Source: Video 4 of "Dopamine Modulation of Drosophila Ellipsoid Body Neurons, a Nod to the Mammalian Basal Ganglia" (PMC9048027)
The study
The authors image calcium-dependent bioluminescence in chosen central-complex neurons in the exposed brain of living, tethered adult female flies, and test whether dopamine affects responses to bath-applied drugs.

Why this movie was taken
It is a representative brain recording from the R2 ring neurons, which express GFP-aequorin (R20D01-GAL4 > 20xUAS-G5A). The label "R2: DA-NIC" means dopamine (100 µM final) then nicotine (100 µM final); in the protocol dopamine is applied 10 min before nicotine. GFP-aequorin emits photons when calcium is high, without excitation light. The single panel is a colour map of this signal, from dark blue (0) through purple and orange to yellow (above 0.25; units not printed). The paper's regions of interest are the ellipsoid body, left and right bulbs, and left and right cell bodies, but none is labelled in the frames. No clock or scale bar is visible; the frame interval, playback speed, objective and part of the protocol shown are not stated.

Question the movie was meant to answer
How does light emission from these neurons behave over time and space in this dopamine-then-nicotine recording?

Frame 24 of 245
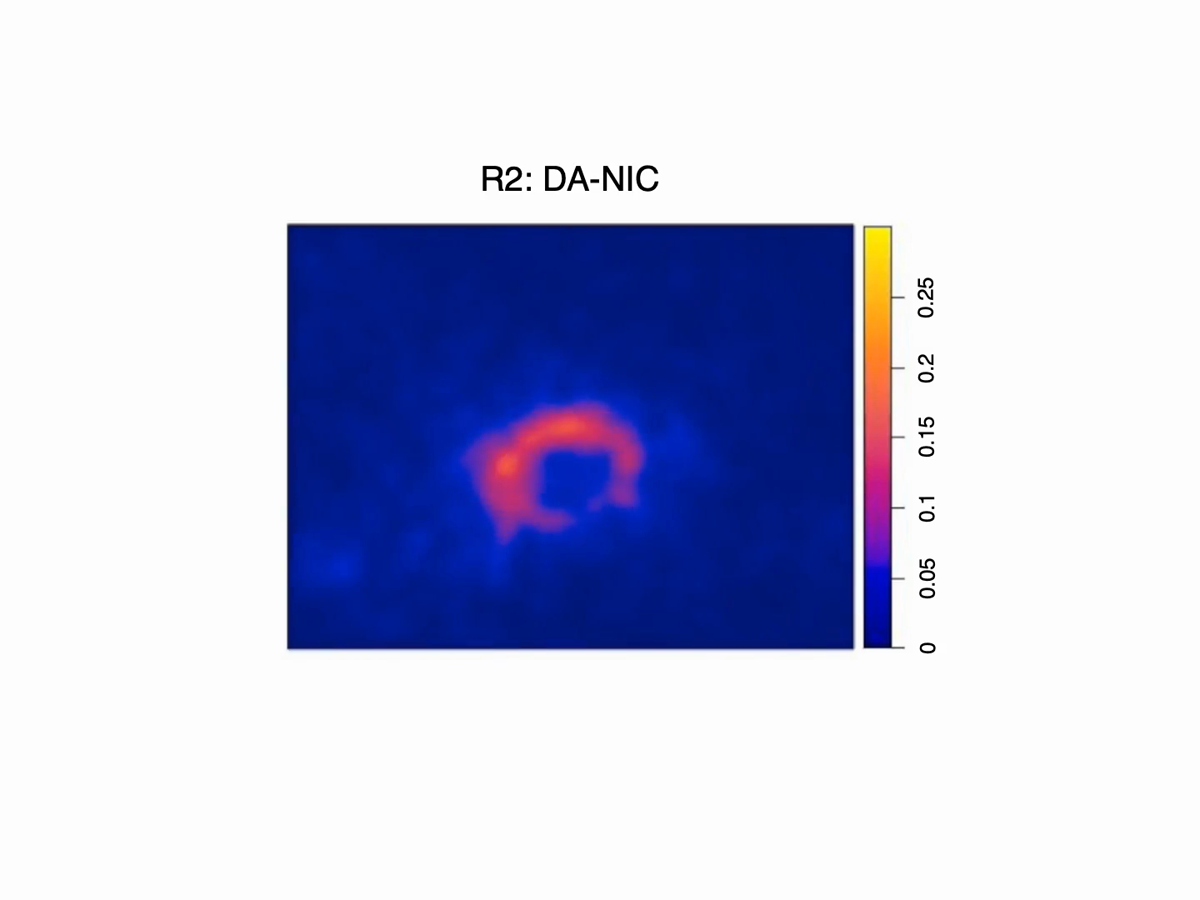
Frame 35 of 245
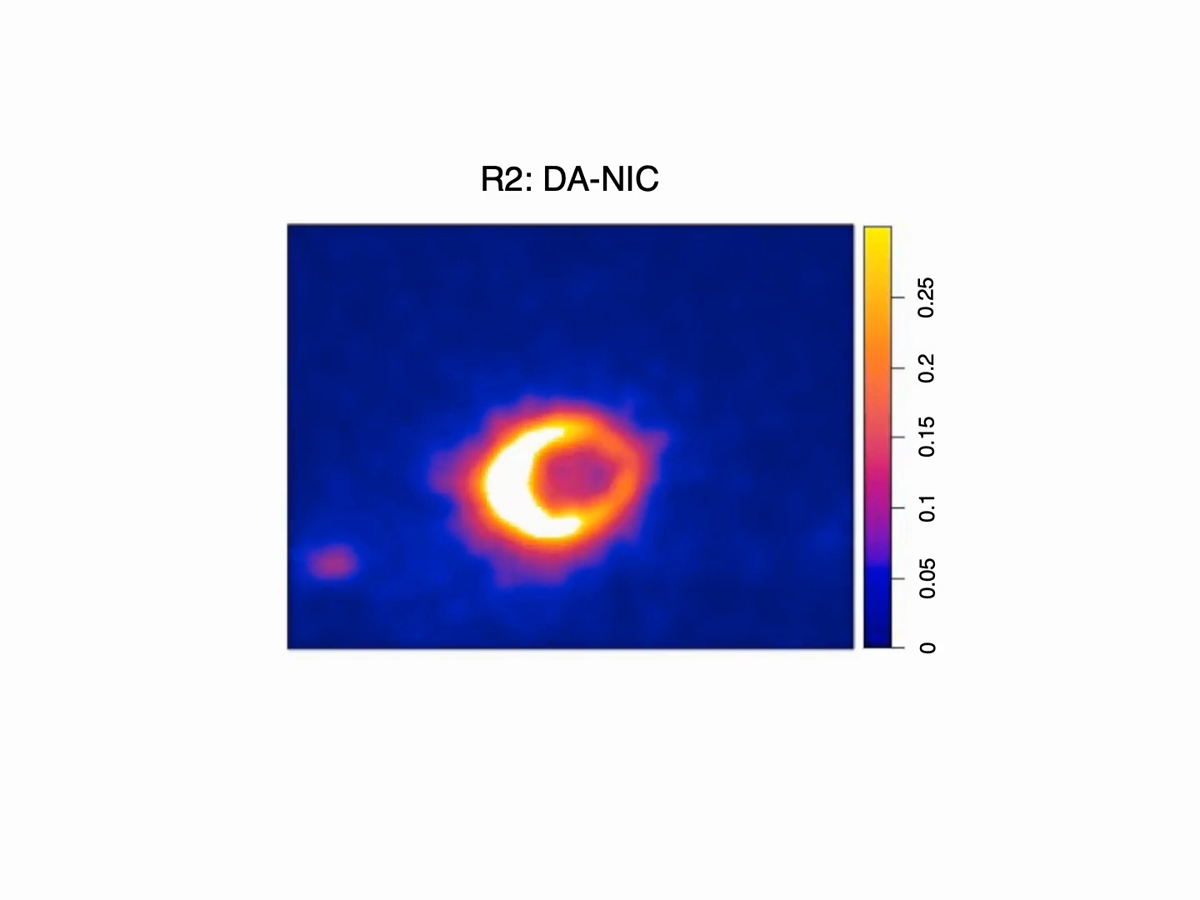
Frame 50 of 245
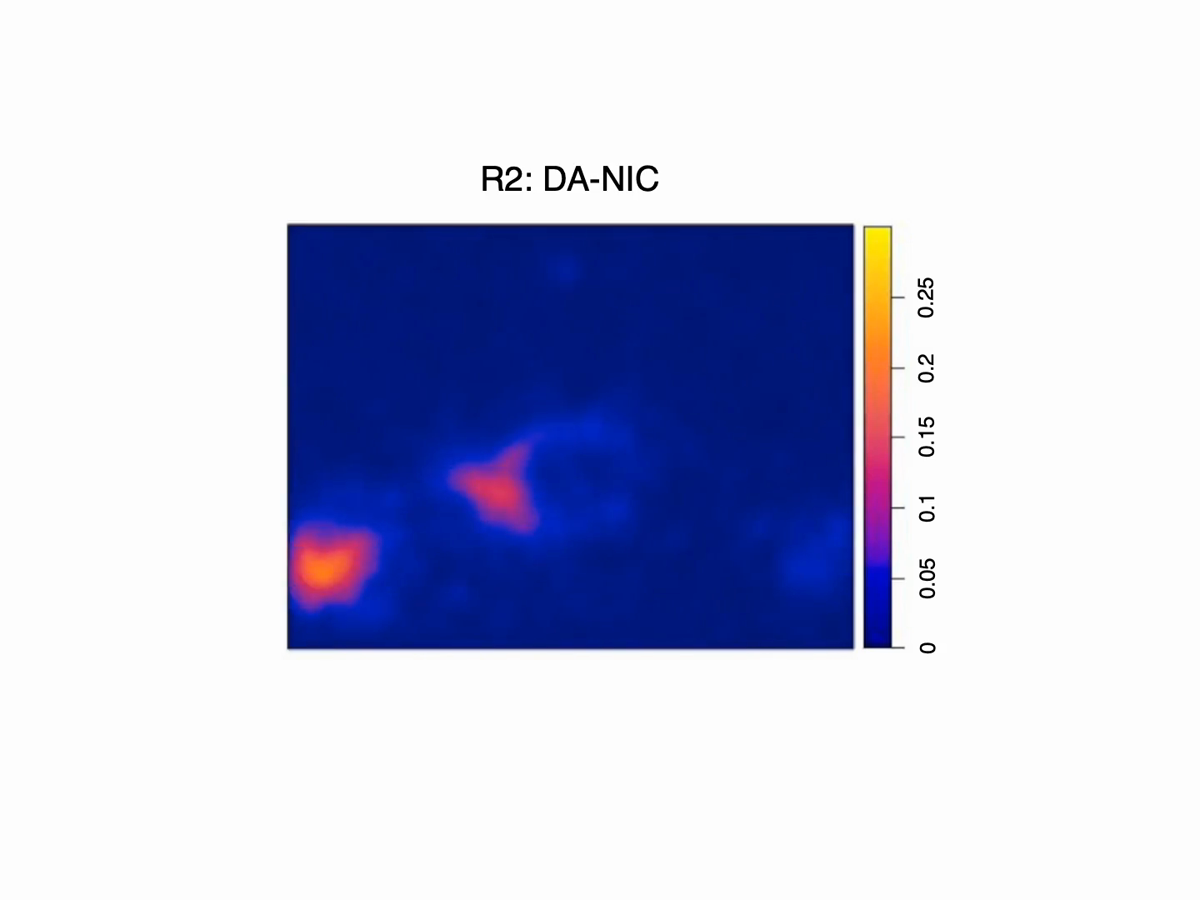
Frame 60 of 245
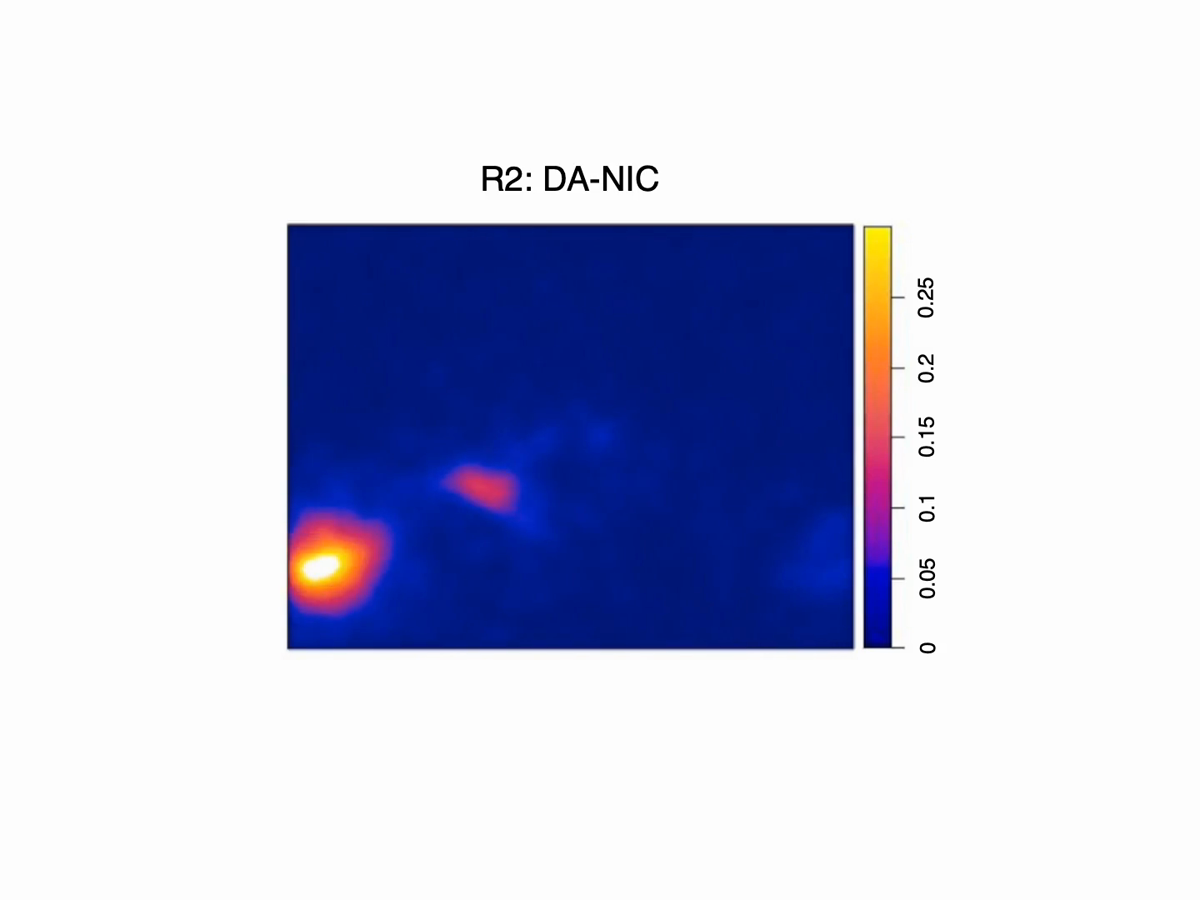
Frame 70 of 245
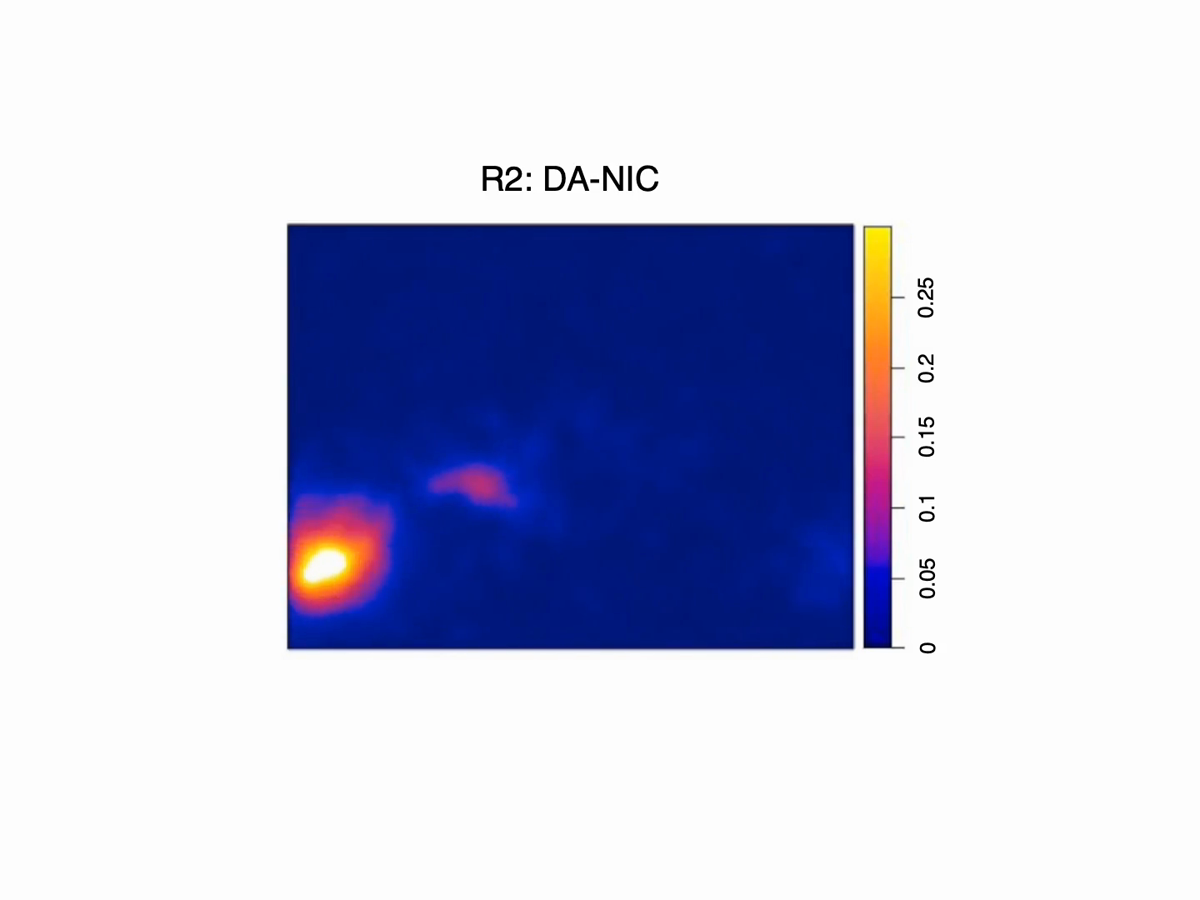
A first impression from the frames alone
Somata start before the ring surge but rise steeply only as the axons go dark. Seen: a faint patch at the later cluster position is present by frame 21, before the ring surge. At frames 28-35, with the ring off scale, the cluster reaches only about 0.07-0.1. It then climbs to about 0.2 and off scale across frames 48-60 while the ring collapses, and stays off scale until about frame 89. So the somata are not simply late to start: a small early phase is followed by a large one that coincides with axonal fading. Inference: a separate slow somatic process, such as store release, store-operated entry, continuing nicotinic entry or failing clearance, may follow a brief phase driven by voltage-gated channels. Alternatively, calcium may stay high in the axons after their charged aequorin is spent, so that only the somata still report it. In the companion nicotine-only recording, one cluster brightened with the first arc and faded before the ring peak, so the lag is not a fixed somatic property.

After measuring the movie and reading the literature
Cell bodies brighten mainly as axons go dark
In one dopamine-then-nicotine recording from fly ring neurons, the cell bodies on one side glow weakly during the brief flash of their axon ring and reach a much longer-lasting peak after the ring has mostly faded; a fainter cluster on the other side also peaks late.

The tests that would settle the cause (a sensor that is not consumed, discharge of remaining aequorin, channel and store blockers, more flies) cannot be run here. What follows separates timing, which is seen, from mechanism, which is not.

R2 ring neurons have lateral cell bodies, dendrites in the bulb and axons in the ellipsoid-body ring. The movie contains 49 distinct images. The ring lights at u1, surges at u5-u7 and is half gone at u8. The left cell bodies rise above glare at u4 (0.035 against at most 0.016 at equal distance), stay near 0.07 during the ring peak, pass half-maximum at u9.5, plateau off scale at u13-15 and halve only at u21. About 91% of their light comes from u10 on. The order survives assuming clipped pixels were two or four times brighter. The right cluster also peaks late (u11), but is faint and, before u8, no brighter than glare. So the late peak is 2 of 2 clusters in one fly, while the small early light and the large late phase are each 1 of 2. The early phase as a separate step rests on a single flat interval.

The lag is not general. In the nicotine-alone R2 movie the visible cluster peaks five images before the ring, so repetition is 0 of 1.

I favour an ordinary reading: neurites respond fast, while large cell bodies fill and clear slowly with nicotine still present, and spent aequorin shortens the axonal signal. The left bulb stays lit beside its cell bodies, but the right bulb does not, which counts against this. A worst-case depletion calculation shows that axonal calcium could still be above its pre-surge level while the somata peak; with half the pool unspent it would have fallen well below. So the 'handover' may be partly illusory. The late rise of the somata is not: it persists under every pool size tried. A separate somatic source is possible and untested.

The paper partly contains this. Figure 5D plots longer cell-body than ring latencies after dopamine, with widely overlapping intervals; the text does not discuss it, and the nicotine-alone profiles in Fig 4C are peak-aligned. R5 neurons show no consistent soma lag. The nearest result is PMC4596083, in which nicotine lights mushroom-body dendrites first and cell bodies later with the same sensor. What remains new is the peak order and long left plateau in one R2 fly. Comparing ring and soma peaks within each of the 25 R2 flies already recorded would show whether it is general.

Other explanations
1. Axonal aequorin depletion hides continuing axonal calcium (about 25% as main cause of the apparent handover). New test: light divided by pool remaining, assuming the worst case that the pool equals all light seen. The ring's rate falls from 0.33 (u7) to 0.12-0.13 (u12-u17) and then stays flat, above its pre-surge 0.065-0.071 (u3-u4). So under full depletion axonal calcium could still be raised during the soma peak. With 10% of the pool left over the rate is 0.05-0.07 by u13-u17, near pre-surge; with 50% left it is 0.016-0.023, well below. The movie cannot choose. This weakens my first argument that the slowing decay (0.5-0.6 per image at u7-u9, then mostly 0.1-0.25) speaks against depletion. Under all three assumptions the left soma rate still climbs several-fold from u7 to u15-u17, so the somatic delay is not made by ring depletion.

2. Distinct slow somatic source: store release, store-operated entry or continuing nicotinic entry (about 12%). For: nicotine can evoke a delayed thapsigargin-sensitive rise (PMC1803028). Against: that rise is in axon lobes, minutes later (mean 8 min). Nothing here tests source.

3. Late recruitment of other cells in the cluster, or one hemisphere responding later (about 10%). For: lit area grows 23 to about 40 blocks; arcs brighten in turn in both R2 movies. Against: stable centroid; no new ring arc accompanies the late soma rise.

4. Optical artefact: below 3% for the left cluster.

5. Dopamine causes the delay: untestable with one fly per condition. Fig 5D means agree in direction, but intervals overlap widely.

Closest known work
Nearest: PMC4596083 (opened). GFP-aequorin, nicotine, mushroom bodies: calyx/cell-body region with two peaks (about 9 and 15 s), assigned to dendrites then cell bodies; about 80 s total; lobes one peak at about 10 s, about 55 s. Same: sensor, drug, cell bodies last. Differs: Kenyon cells, no dopamine, seconds apart, regions overlapping in most flies.

PMC9048027 (source, opened): Fig 5D plots later soma than EB onset after dopamine.

PMC5960692 (opened by keyword): GCaMP, odours, prolonged responses more frequent in Kenyon somata than dendrites. Differs in cell, stimulus; axons not compared.

PMC1803028 (opened by keyword): same method; KCl signals in ellipsoid body and cell bodies of C232 ring neurons with both traces plotted (figure not viewed); delayed nicotine rise in mushroom-body lobes, not somata.

PMC3092744 (opened by keyword): consuming remaining aequorin for calibration, the discharge test missing here.

Left as new: in one R2 fly, the soma peak falling after ring collapse, and a long left soma plateau.

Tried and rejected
- Ring glare as the left early signal: rejected. For the right cluster before u8: not rejected.
- Drift or focus: left centroid stable.
- Clipping creating the lag: rejected; order unchanged with white blocks at 2x or 4x.
- 245 independent time points: rejected, 49 images.
- Fixed R2 soma lag: rejected by Video1.
- Both bulbs persisting with their somata: rejected, left only.
- Video1 left-edge glow as a repeat: not counted.
- Depletion ruled out by ring decay: withdrawn after a check.
- R5 and E-PG movies as controls: no usable soma cluster.

